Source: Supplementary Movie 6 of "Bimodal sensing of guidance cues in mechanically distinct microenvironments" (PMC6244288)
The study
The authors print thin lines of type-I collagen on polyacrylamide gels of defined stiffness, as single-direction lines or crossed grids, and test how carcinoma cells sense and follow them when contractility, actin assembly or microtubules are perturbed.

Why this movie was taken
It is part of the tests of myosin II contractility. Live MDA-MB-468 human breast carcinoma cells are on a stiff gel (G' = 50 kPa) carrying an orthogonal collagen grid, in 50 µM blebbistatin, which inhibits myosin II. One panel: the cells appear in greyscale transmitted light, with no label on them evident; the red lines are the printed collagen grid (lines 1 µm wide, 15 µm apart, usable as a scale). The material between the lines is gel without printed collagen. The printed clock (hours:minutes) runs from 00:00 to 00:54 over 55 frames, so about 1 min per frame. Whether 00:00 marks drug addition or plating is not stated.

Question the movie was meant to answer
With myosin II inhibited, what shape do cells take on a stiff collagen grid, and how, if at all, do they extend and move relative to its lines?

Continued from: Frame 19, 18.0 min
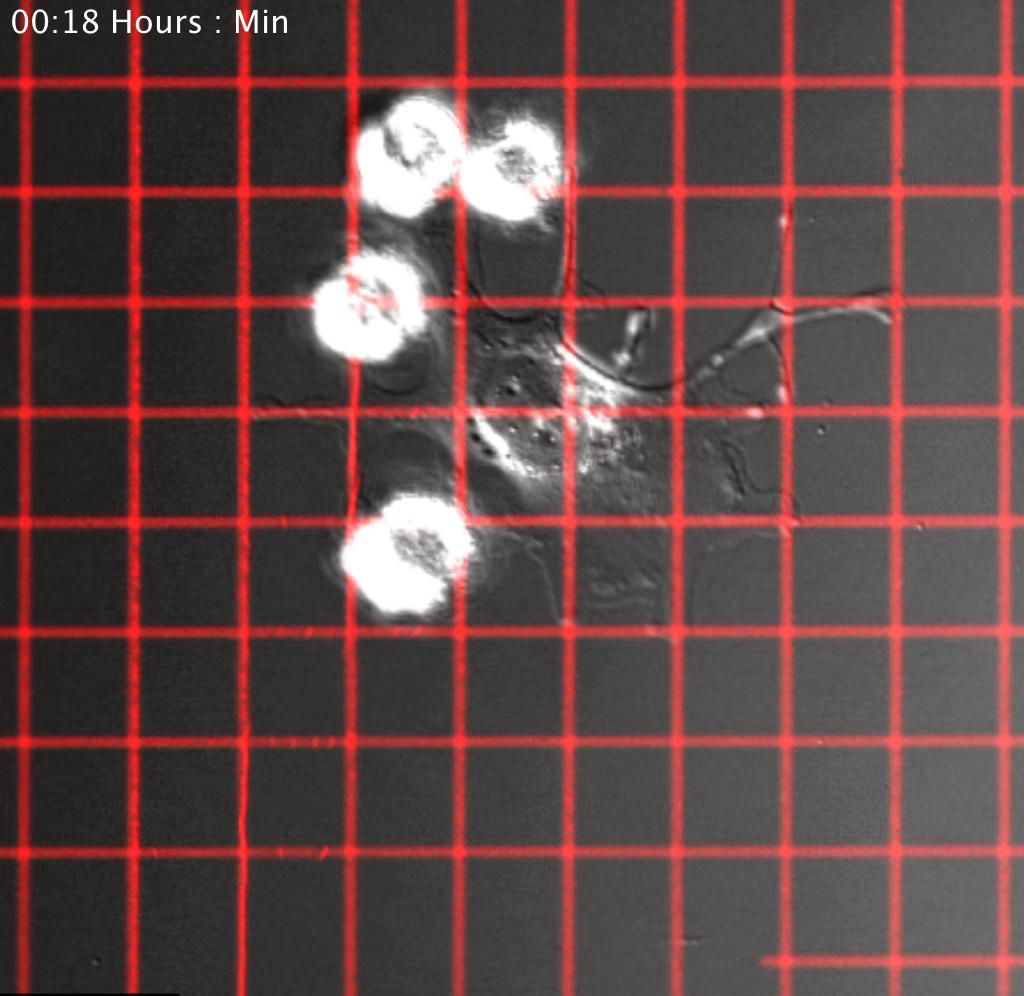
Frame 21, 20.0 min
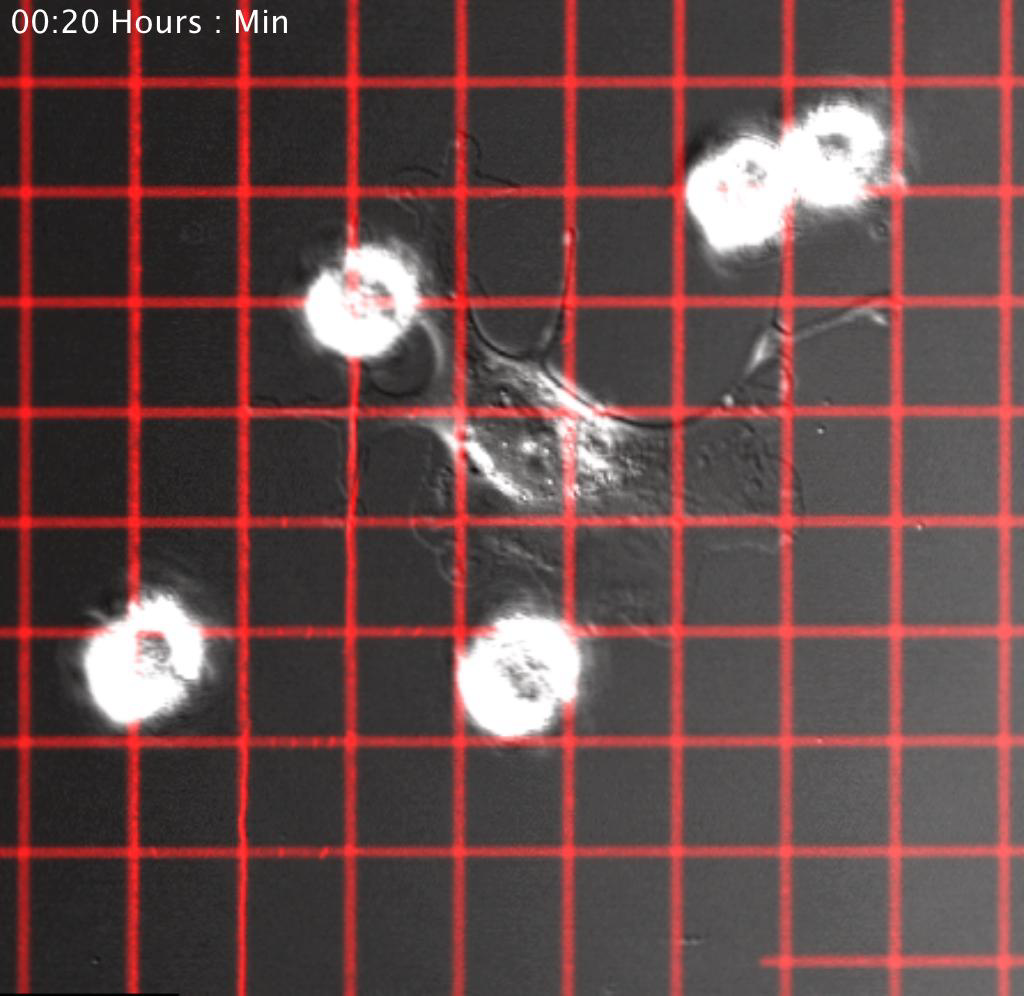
The cell's thick body is now moving faster as its upper side gives way: the nuclear region and surrounding granules shift about 3–4 µm downward in 2 min, along with the smooth upper-right margin, which recedes about 5 µm. The stub is absorbed by 19 min. The next upper arm then loses its hold, its tip dropping about 8 µm to below the crossing, mostly in the last minute, while its root slides off the collagen. Serial adhesion loss probably lets stored edge tension pull the rear in, though residual myosin II activity remains possible.

On the right, cytoplasm fills much of the gel enclosed by the arms and bulges slightly past the outer collagen line, so protrusion now accompanies the withdrawal. Departing rounded cells reveal a thin lobe at the lower left and an upper-left arm about 8 µm beyond a crossing, branching both ways along the horizontal line. These grew partly unseen. The body's earlier downward creep of under 1 µm/min has roughly doubled, but because the upper-left arm still holds, this is an acceleration rather than established directional migration.

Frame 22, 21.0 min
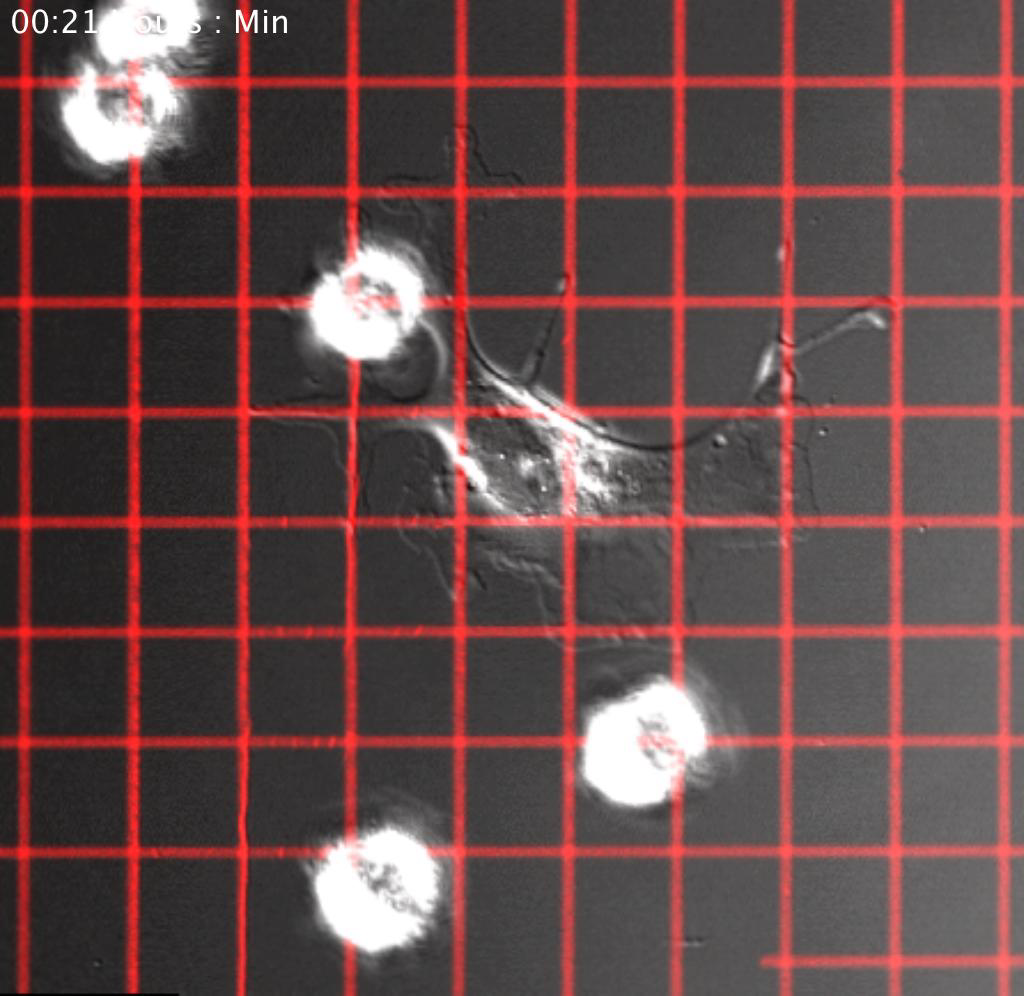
The cell is drawing in its upper side while actin-driven protrusion continues elsewhere, and its body speeds up, the nuclear region moving 2.5–3 µm downward in this one minute. The released upper arm shortens again, its beaded tip dropping about 5–6 µm to a thin strand tilted off the collagen. The margins on either side withdraw about 3–4 µm, almost merging two bays into one thick, smooth arc between the upper-left and right arms. That shape fits a tensed edge suspended between its remaining anchors, although membrane tension and residual myosin II cannot be separated here. The body now keeps pace with the receding edge, as expected if the loss of the second upper anchor removed resistance.

The body's lower border advances about 2 µm, as do the right-hand lobe beyond its collagen line and the lower-left sheet, whose rounded lobe becomes a pointed tip along a vertical line. A departing rounded cell exposes more of the lower sheet, which spans a grid square and reaches the next horizontal line; its growth was partly hidden. The upper-left arm still holds, and its left branch gains roughly 2 µm, so the cell has not committed to one direction.

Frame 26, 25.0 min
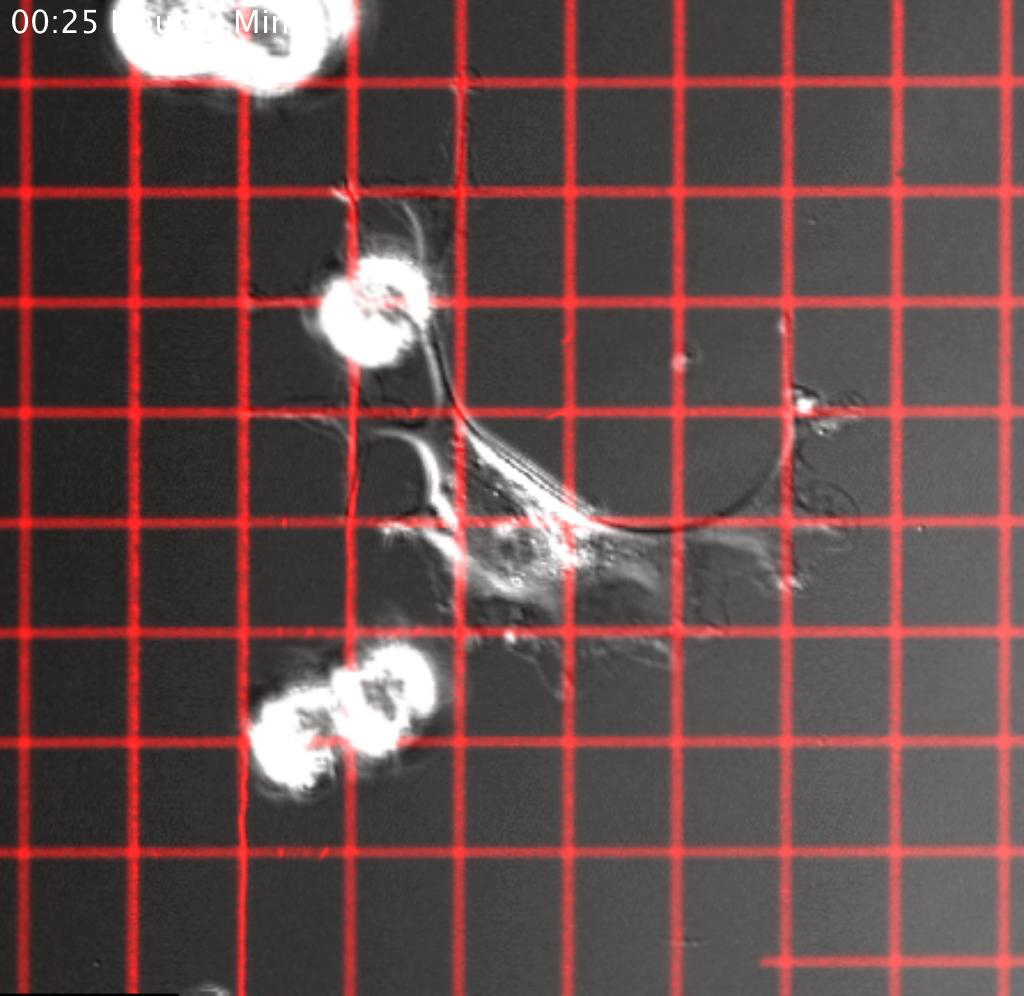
With myosin II inhibited, the cell now moves its body clearly: the nuclear region and granules travel about 9 µm downward and 3 µm leftward in 4 min, crossing a collagen line, while the upper-right edge recedes at nearly 3 µm/min. The quickened pace of the previous minutes is now sustained at just over 2 µm/min, though it is not yet lasting directional migration.

Release precedes withdrawal again. The beaded upper arm is absorbed by 24 min, and the far-right strand then collapses by roughly 15 µm, mostly after 23 min. As it does, a small fan grows along the horizontal line from the crossing at its base, so withdrawal and actin assembly coexist within micrometres. A lower-central tip gains about 7 µm along its vertical line, and a left-hand sheet condenses onto collagen, leaving a smooth concave edge.

The upper-left arm still advances about 7 µm up its line as its base narrows into a taut neck. Protrusion there is apparently uncoupled from body movement: probably edge tension, with any residual myosin II activity, draws the body toward remaining lower anchors.

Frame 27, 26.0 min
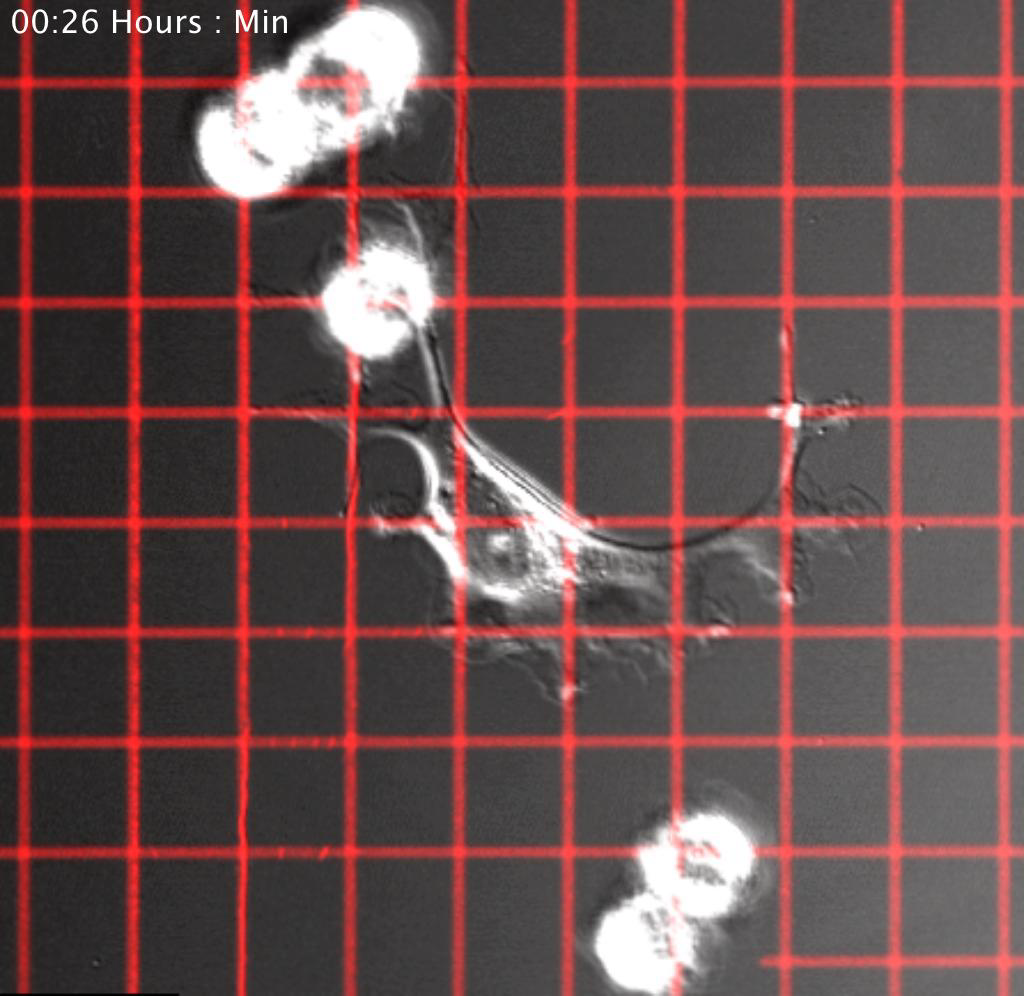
The cell keeps shifting downward as a unit: the nuclear region moves about 1.5 µm in this minute and the thick concave upper edge sinks about 2.5 µm, a little slower than before. The arc still hangs between the upper-left and far-right arms, as expected of a tensed edge between surviving anchors. What remains of the collapsed far-right strand gathers into a compact knob on its crossing, so collagen still holds that corner.

Actin-driven protrusion continues at the opposite margin. The lower-left sheet spreads about 2 µm past a crossing, and the right-hand fan gains 2–3 µm. The lower-central tip barely lengthens but condenses onto its vertical line, as earlier tips did, probably consolidating adhesion there. Thin sheet beside it still covers bare gel.

The pair of rounded cells near the lower-left margin drifts away about 50 µm without disturbing it, which supports their being unattached. A rounded cell stays over the upper-left arm and newcomers cover its left branch, so growth there cannot be judged.

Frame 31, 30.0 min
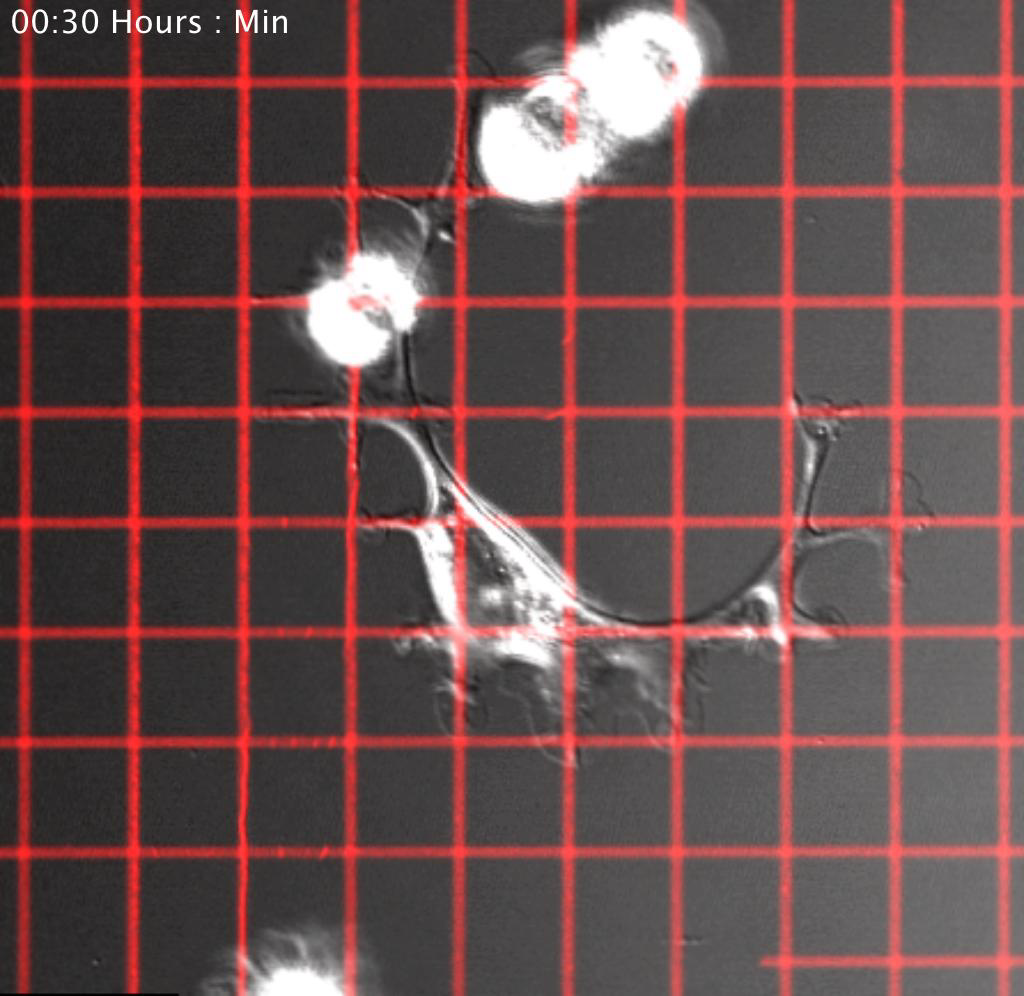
The cell is now migrating persistently, with front and rear advancing together despite myosin II inhibition. The nucleus moves about 7 µm downward, while the thick upper edge keeps sinking steadily at about 2.5 µm/min, so the displacement that quickened near 20 min now looks like directional movement.

The front is being shaped by the grid. The lower sheet divides into three lobes, one on each neighbouring vertical line, with the middle one gaining about 9 µm and passing the next horizontal line. Protrusion probably persists where integrins bind collagen, while the sheet between lags. On the right, the fan condenses into an arm by 27 min, reaches the next vertical line by 29–30 min and branches both ways along it, while the sheet beside it clears into concave webs.

At the rear, the far-right knob loosens as its upper strand withdraws about 10 µm and the strand below tilts off its line. The upper-left arm still holds, its forked end thinning into strands. Edge tension through these anchors could help pull the body, but residual myosin II remains possible.

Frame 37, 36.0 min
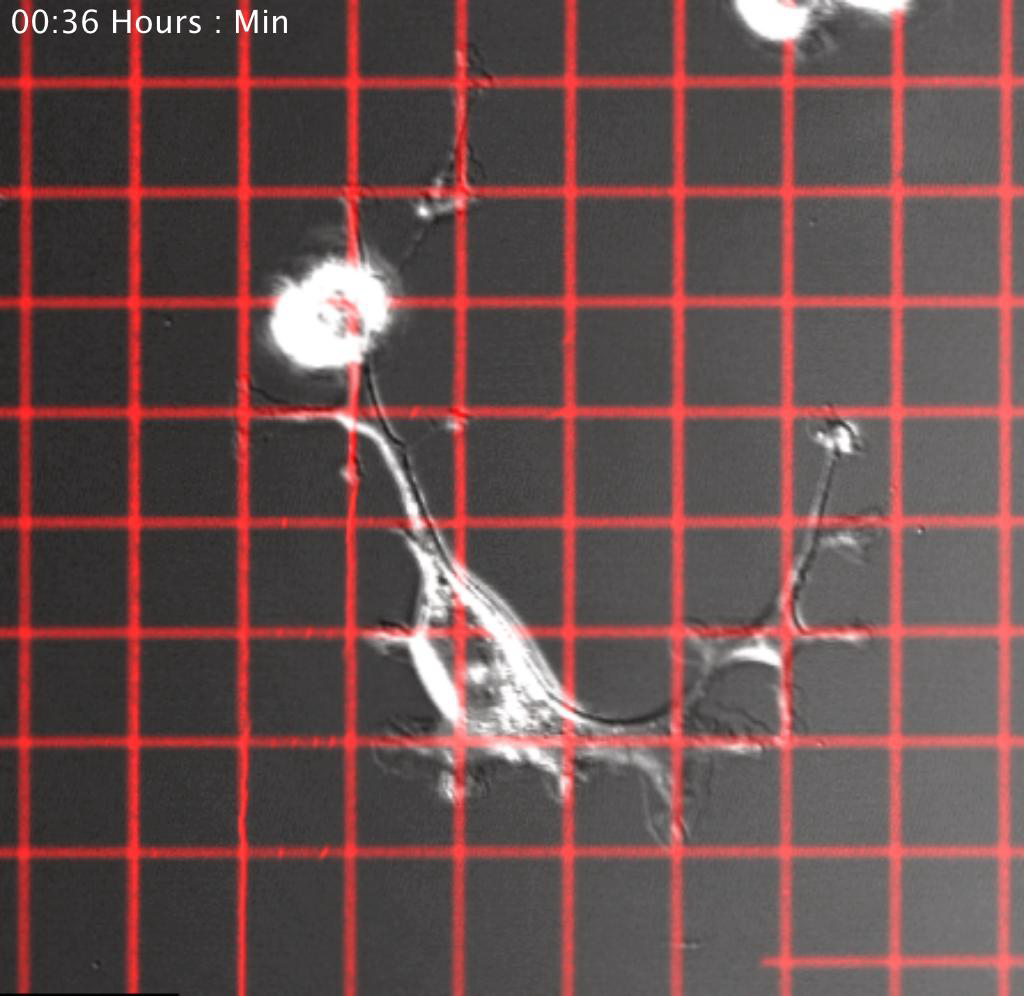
The cell keeps migrating under myosin II inhibition, at much the same pace. The nucleus moves about 10 µm downward in 6 min and the concave upper edge sinks about 14 µm, or 2–2.5 µm/min. The front has reached the next horizontal line and spreads both ways along it. The lead passes from the middle lobe to the right-hand one, which gains roughly 13 µm along its vertical line, so actin-driven growth still switches among collagen tracks. The lower-right process and front sheet meet at a crossing by 35–36 min, enclosing another window of bare gel.

The rear stretches before it lets go. The upper-left neck straightens into a long cable, and one fork thins to a beaded thread while its tip persists. Small knobs remain on collagen beside the neck, at least one on a fine fibre, suggesting that adhesions outlast withdrawal, probably because weak contraction releases them slowly. The far-right knob slips about 4 µm below its crossing without collapsing. The right-hand arm leaves its outer vertical line at 35–36 min, so reaching a line does not guarantee lasting attachment.

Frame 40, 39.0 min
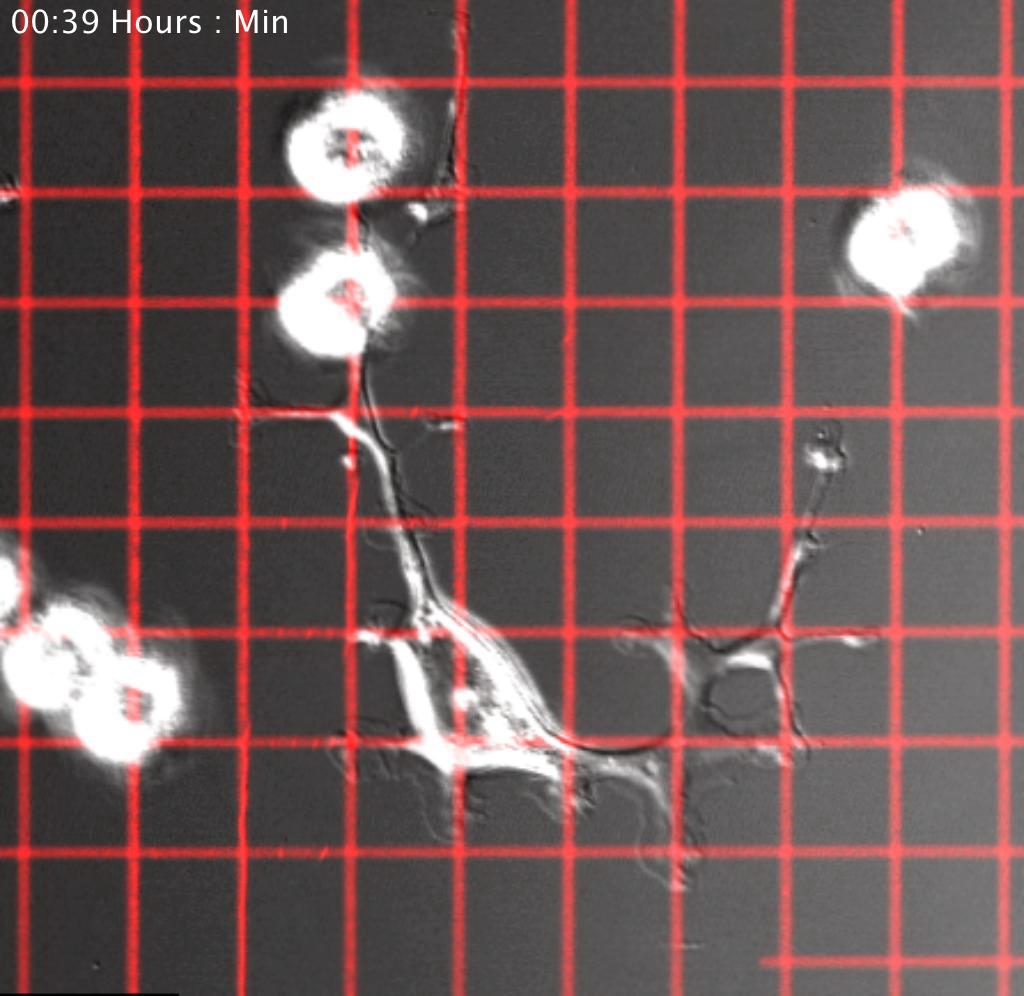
The cell keeps migrating but more slowly, and its path begins to bend: its nuclear region sinks about 3 µm in 3 min, roughly 1 µm/min against nearly 2 before, while also drifting about 2 µm leftward. The concave upper edge sinks about 4 µm. Growth now splits in several directions, which may dilute the advance, as could resistance from the stretched upper-left cable, which still holds.

At the front, the right-hand lobe gains about 6 µm along its collagen line and passes the next horizontal line, while the left lobe reaches the neighbouring vertical line. Between the lower lobes, the body margin thickens into a tensed, nearly straight edge. On the right, thin cytoplasm narrows the enclosed window, and a new lobe extends 8–9 µm back toward the bay along a horizontal line, so protrusion is not confined to the front.

The rear still yields unevenly. The far-right strand's side fan collapses by 38 min and its knob slips about 3 µm, yet the upper-left fork's tip advances about 4 µm despite its thin, beaded link. Local actin assembly probably persists there, largely uncoupled from the body.

